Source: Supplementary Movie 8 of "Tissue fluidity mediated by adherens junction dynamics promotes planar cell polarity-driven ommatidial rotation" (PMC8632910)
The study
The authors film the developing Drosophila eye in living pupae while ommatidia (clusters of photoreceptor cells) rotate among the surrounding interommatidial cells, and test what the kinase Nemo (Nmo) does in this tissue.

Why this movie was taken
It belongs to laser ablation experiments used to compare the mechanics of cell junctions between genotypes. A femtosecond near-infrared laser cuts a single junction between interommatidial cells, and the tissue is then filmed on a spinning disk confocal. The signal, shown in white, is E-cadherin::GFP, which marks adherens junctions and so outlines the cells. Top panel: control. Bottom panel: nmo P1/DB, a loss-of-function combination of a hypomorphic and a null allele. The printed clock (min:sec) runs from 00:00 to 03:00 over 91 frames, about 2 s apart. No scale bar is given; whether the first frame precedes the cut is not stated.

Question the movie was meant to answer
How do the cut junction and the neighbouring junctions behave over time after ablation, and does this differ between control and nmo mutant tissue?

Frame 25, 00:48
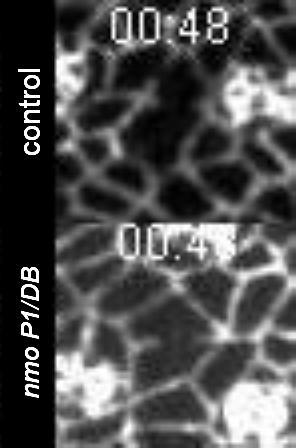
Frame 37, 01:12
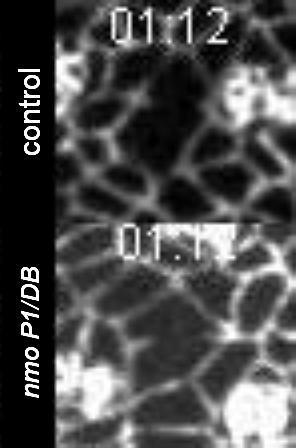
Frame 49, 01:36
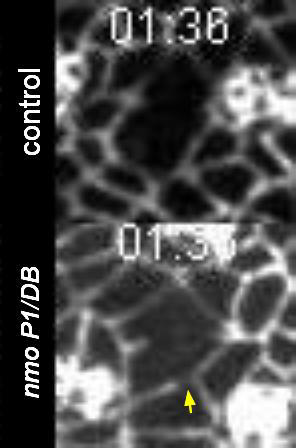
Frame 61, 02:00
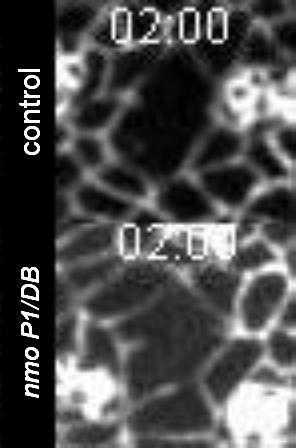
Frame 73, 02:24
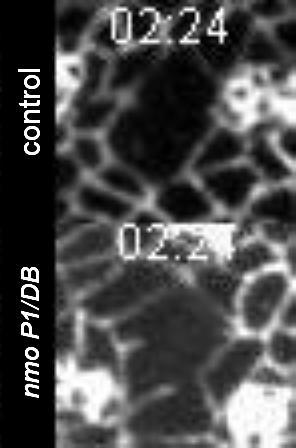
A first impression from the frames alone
A non-targeted nmo contact thins beside a vertex and then parts, about a minute after the cut. Seen: the link to the three-cell vertex narrows from about 01:00-01:12, shows a gap by 01:32-01:36, and the gap widens as the neighbouring cell's wall withdraws and its kink smooths. The rest of the border stays as a long stub. Known: vertices concentrate tension and have specialised adhesion proteins. Inference: failure after tens of seconds under shifted load looks like slow, force-dependent adhesion loss at a vertex, not direct laser cutting. Nemo may be needed for junctions to withstand redistributed load, even though the openings of the two cuts are similar.

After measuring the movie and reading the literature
Uncut mutant junction parts after nearby laser cut
In one laser cut filmed in a fly eye lacking normal Nemo kinase, one neighbouring cell border that was not cut slowly lost its E-cadherin link to a cell corner and parted about a minute later, an event the authors themselves mark with an arrow and describe.

The claims that matter most cannot be tested here: whether tension caused the break, and whether losing Nemo makes it likelier. The film holds one nmo cut and one control cut, in one plane, with one marker. The event itself is real, and the authors already report it.

In the mutant, one border that the laser did not touch loses its attachment to a three-cell corner. The cut happens between 00:34 and 00:36, and the cut border loses continuity within one frame, which shows the measurement detects a break. The second border has no such step. Its link to the corner matches the rest of the border for about 20 seconds, thins from about 00:54-01:00, is clearly weaker at 01:30, and reaches background by about 02:20 while the stub and facing wall persist. The ends then lie further apart.

A field-wide test of tracked borders agrees. Of 6 mutant borders, the cut one and this one fall to background; a third fades to about a quarter without a visible gap. Of 30 control segments, only the cut one is lost. None of 8 is lost in the gain-of-function cut, but its cut border was not tracked, so that null is weak.

Some results pull the other way. Wound-facing borders dim in both genotypes, so a wound response that removes E-cadherin probably contributes. Relaxation of the wall's kink is small. Direct laser damage is unlikely given the delay and a distance of about 2 micrometres, and membranes joined without visible E-cadherin remain possible.

The paper describes this event. The movie description gives the break at about 1:30 with a yellow arrow, Fig. 6c marks the same gap in this recording, the text says unsevered junctions snap under stress, and Supplementary Fig. 8 prints a second mutant cut with spreading ruptures. The first reader's idea that mutant junctions cannot bear redistributed load is essentially the authors' idea. The slow, vertex-end course was not found in the passages read.

One mismatch is worth noting. The authors report larger mean recoil in the mutant, yet in this pair the wound opens about equally, 35% mutant and 38% control at 01:38. A weaker contact is therefore possible, but one pair with different cell geometry cannot decide. Gaps at three-cell corners under force are also known in Fimbrin mutant embryos. Added interest is low.

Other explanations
1) Damaged flanking cell loses E-cadherin (wound response), about 20% as main cause and likely a contributor. For: wound-facing dimming, including a third nmo border to 0.26 of start. Against: only the neck reaches background, with ends diverging. 2) Direct or spreading laser damage, about 5%. For: about 2 um away. Against: no step at frame 19; authors state a 0.5 um cut line. 3) Focus loss or bleaching as the whole cause, about 10%. For: one plane, shared dimming. Against: shaft and wall beside the gap remain. Separately, membranes may still be joined where E-cadherin is not seen: untested. 4) Arrow overlay or splice: excluded.

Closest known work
PMC8632910 (source, opened): same event, recording, arrow and load explanation. Left over: the time course, the vertex-end site and the similar opening of this one pair. PMC11888364 (opened): Fimbrin mutant fly embryos show E-cadherin gaps at 21% of 3-cell junctions versus 3% in wild type, tied to force; developmental, not laser-triggered, different gene. PMC6894751 (not opened, abstract opening only): Sidekick at tricellular adherens junctions. PMC6826034 (not opened, abstract opening only): beta-catenin falls at wound-edge junctions in larvae, relevant to rival 1.

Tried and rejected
Two scripts failed and were redone (27, 37). A first recoil track had wrong start points and its recoil numbers are discarded. A fixed window suggested that the control's upper-right wall vanished (71 to 11); following the moving wall shows it dims and shifts but persists (about 40, background about 5). It lies near the clock, so that is a weak check. Kink relaxation is too noisy to rely on.

